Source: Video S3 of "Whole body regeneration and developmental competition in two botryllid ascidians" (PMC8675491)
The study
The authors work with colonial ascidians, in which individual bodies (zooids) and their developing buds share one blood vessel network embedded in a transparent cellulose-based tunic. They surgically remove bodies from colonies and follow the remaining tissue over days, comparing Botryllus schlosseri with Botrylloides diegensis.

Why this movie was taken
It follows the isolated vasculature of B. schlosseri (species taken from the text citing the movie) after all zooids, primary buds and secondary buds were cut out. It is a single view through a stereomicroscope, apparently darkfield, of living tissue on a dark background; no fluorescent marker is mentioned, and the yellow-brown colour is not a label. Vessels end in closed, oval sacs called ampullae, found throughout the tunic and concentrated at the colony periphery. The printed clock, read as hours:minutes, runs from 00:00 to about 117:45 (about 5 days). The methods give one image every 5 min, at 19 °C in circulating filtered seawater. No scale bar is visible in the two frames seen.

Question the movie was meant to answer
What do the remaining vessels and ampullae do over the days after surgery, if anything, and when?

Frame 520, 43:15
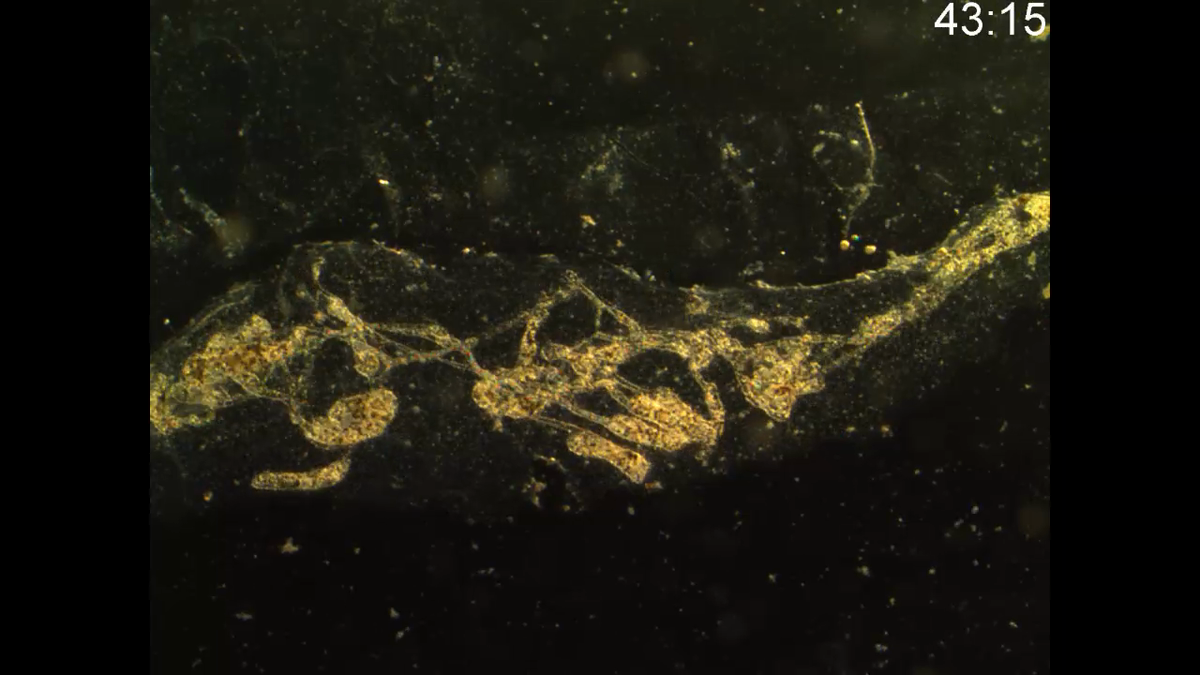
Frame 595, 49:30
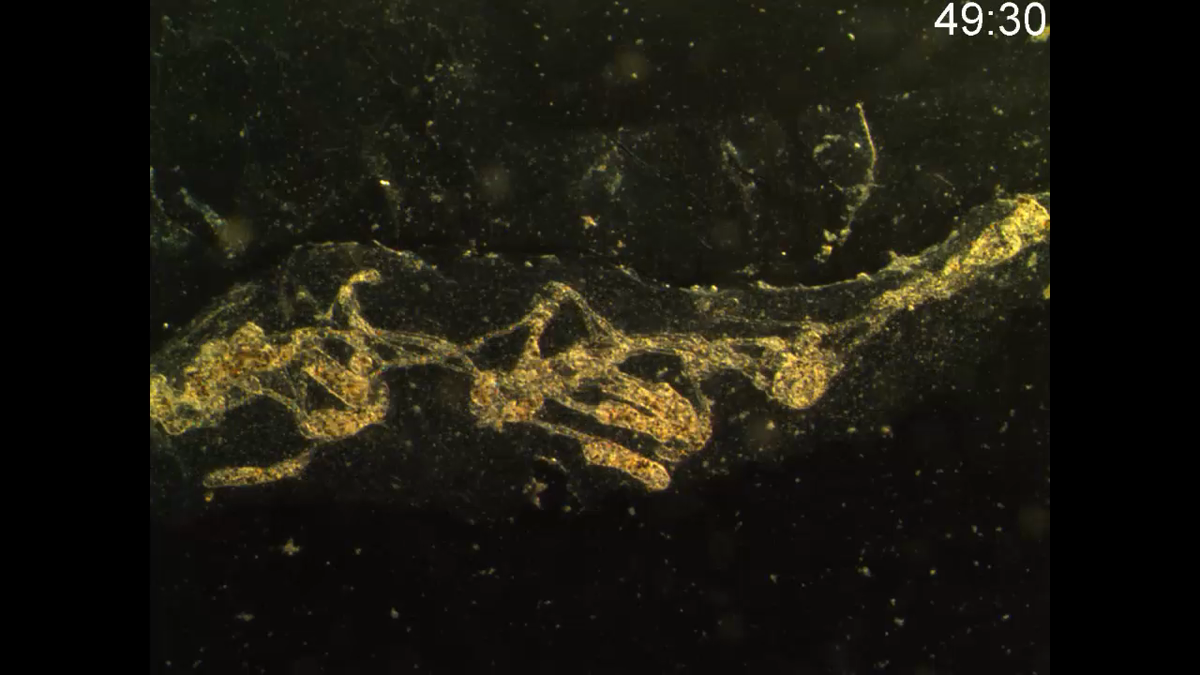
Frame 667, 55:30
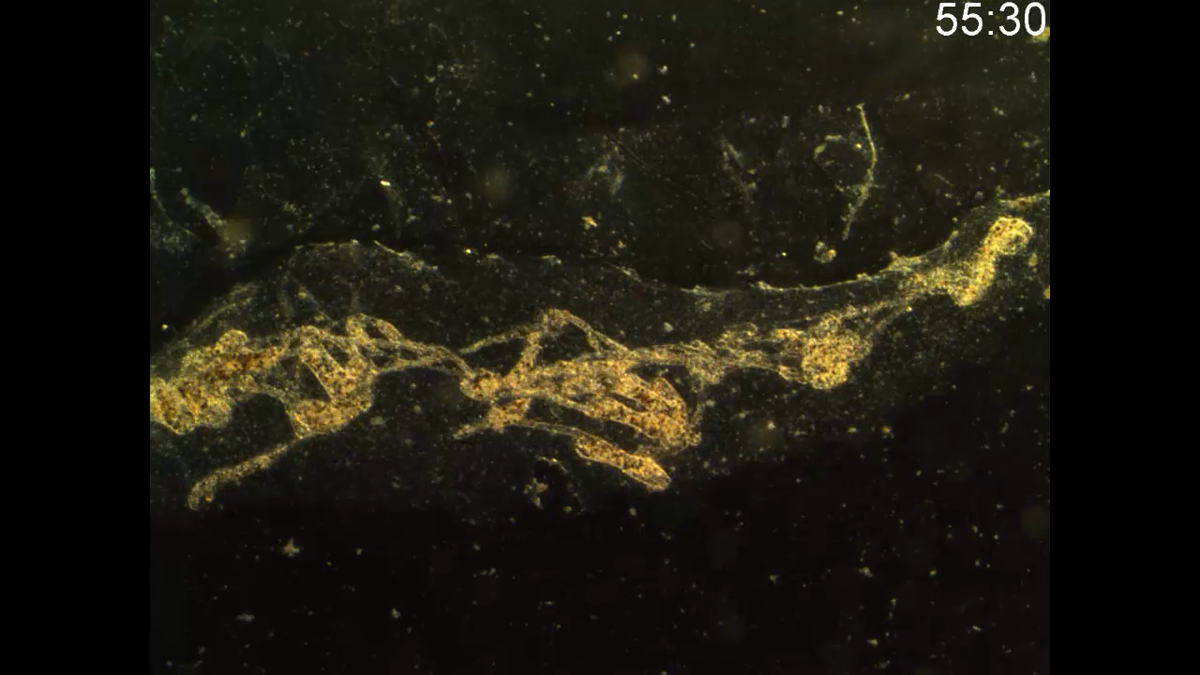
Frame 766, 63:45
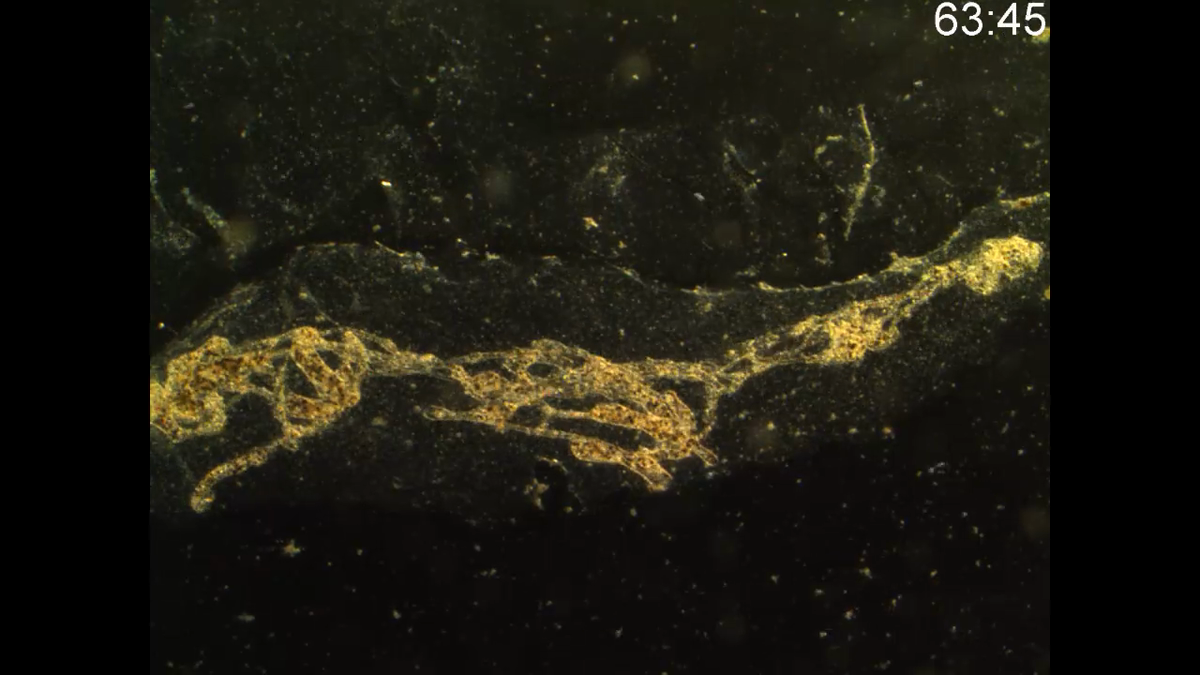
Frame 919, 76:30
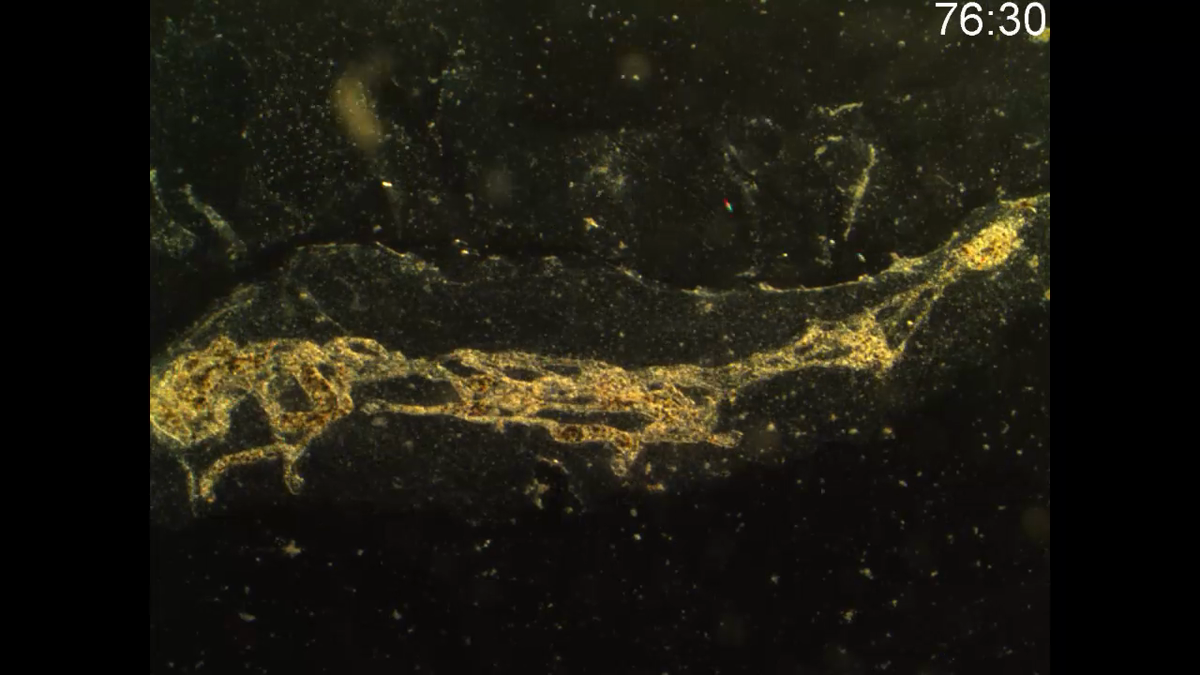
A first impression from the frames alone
The day-five projection returns to the tunic position the main vessel's pointed bend held on day two. Seen: the main vessel's pointed bend stands near the cut edge at about 43-50 h, then sinks and flattens into the cord by about 64-77 h. From about 94 h a new pointed projection rises from the cord at nearly the same place along the network and reaches about the earlier height by 111 h. The notes treat it as a new sprout. Inference: the same vessel segment may be re-extending, or the tunic may keep a softened channel, matrix trace or local cue that guides regrowth. Coincidence is possible because only one such projection is seen.

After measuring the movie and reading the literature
A late vessel sprout near an old bend
In one surgically isolated sea-squirt vessel network, a single spike that rises on day five close to where a vessel had bent on day two has the free, hollow tip of a new sprout, and nothing in the movie shows that it is the old bend returning or that the surrounding tunic remembers the place.

What could not be tested comes first: no other movie covers day five of a vessel remnant, no matrix stain exists, and the vessel walls cannot be followed unbroken through the dense cord. Everything below rests on one projection in one remnant.

After removal of zooids and buds the Botryllus vessels pull together, spread out, and from about day three condense into a cord. On day two a vessel stands as a pointed bend near the cut edge; on day five a pointed projection rises nearby. Is it the same segment, or does the tunic remember?

Both structures are real: tunic drift is only about 4 px, with no splices. The bend sinks from y 284 at frame 610 to y 343 at frame 820. The new projection appears at frame 1090 and climbs to y 274 by frame 1330, its tip moving from x 563 to 529. At matched height the two are 1 px apart at y 318, 11-15 px lower down and 19-27 px near the top; a vessel is 12-20 px wide. They cross while the new one rises. However, the tip then hooks right, and by frame 1414 apex and left limb lie almost on the old ones, which counts against a simple 'different path'.

They differ in kind. The old apex was the elbow of a two-limbed vessel. The new one has a clear, hollow, rounded free tip that nears the cut edge and turns, as a growing sprout or small ampulla would.

Its source is uncertain. Contour tracking puts its tissue about 60 px right of the old crest at frame 808, with a working control, but the old crest is lost at frames 844-880. Optical flow, a weaker tracker that failed its static control, leads the topmost point to only about 20 px right of the old apex, on the right limb of the same bend. Both disfavour the crest itself; neither excludes that limb.

The abandoned path shows no brightness trace above a noisy baseline, though the measure readily sees a vessel. Chance is adequate: 98% of the band had held vessel before frame 700, and I estimate a 17-46% chance that one sprout would match some earlier upper projection.

The paper reports regression and re-extension for this movie, and no positional return in the passages read; the figures opened lack the time points. Sprouting is the known way Botryllus vessels regenerate, and rat cornea prefers new sprouts over old sleeves. Most likely this is an ordinary late sprout.

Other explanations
1. A sprout or re-extension from the right limb of the same bent vessel (about 15%). For: flow leads to that limb, and the contour position x about 600 at frame 808 could also be its foot. Against: free tip; no continuous trace.
2. The same crest point re-extends (about 5%). For: similar position, and final overlap at frame 1414. Against: contour separation of about 60 px at frame 808, different tip, flat interval of about 20 h. Both trackers put the new tissue to the right of the old crest, but neither is unbroken.
3. A tunic channel, matrix trace or cue (about 8%). For: re-used position and final overlap. Against: the ascent path crosses and leaves the old one; no brightness trace above noise, though darkfield cannot see stiffness or matrix chemistry. Untested.
4. Fixed geometry, such as edge shape or a tension point (about 7%). Untested.
5. Stage drift or splicing: excluded.

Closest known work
Nearest: PMC8675491 (opened): same movie, reports regression and re-extension; no positional analysis in the passages read.
PMC4173039 (opened by keyword): B. schlosseri vessels regenerate by sprouting from stumps and walls, with new ampullae at cut edges; zooids present, no test of old tracks in the passages read.
PMC3988187 (opened by keyword): regenerated vessels come from pre-existing vascular cells by sprouting; nothing on position in the passages read.
PMC8882763 (opened by keyword): vascular remodelling after zooid ablation in B. schlosseri, with vessel protrusions on the side facing the surgery.
PMC6863948 (opened by keyword): rat cornea; new sprouting preferred over reuse of empty basement membrane sleeves; cites tumour work reporting reuse. Nearest test of the retained-path idea, in a vertebrate.
PMC5541839: could not be opened.
Left as new: only one late upper sprout near one former bend, with a measured position match; no new mechanism.

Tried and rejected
Optical flow as main tracker: sticks on static specks, forward-backward error up to 25 px, static control failed; reported because it partly contradicts the contour tracker. Contour peak heights clipped at y 285, so a check apices were used, which are themselves caught by cut-edge debris after frame 1330. Brightness trace along the old path: none found, but the sham shifts are noisy. An earlier draft said different tissue was probable; narrowed, because the two trackers disagree in size (about 20 v 60 px). A check was a syntax error.

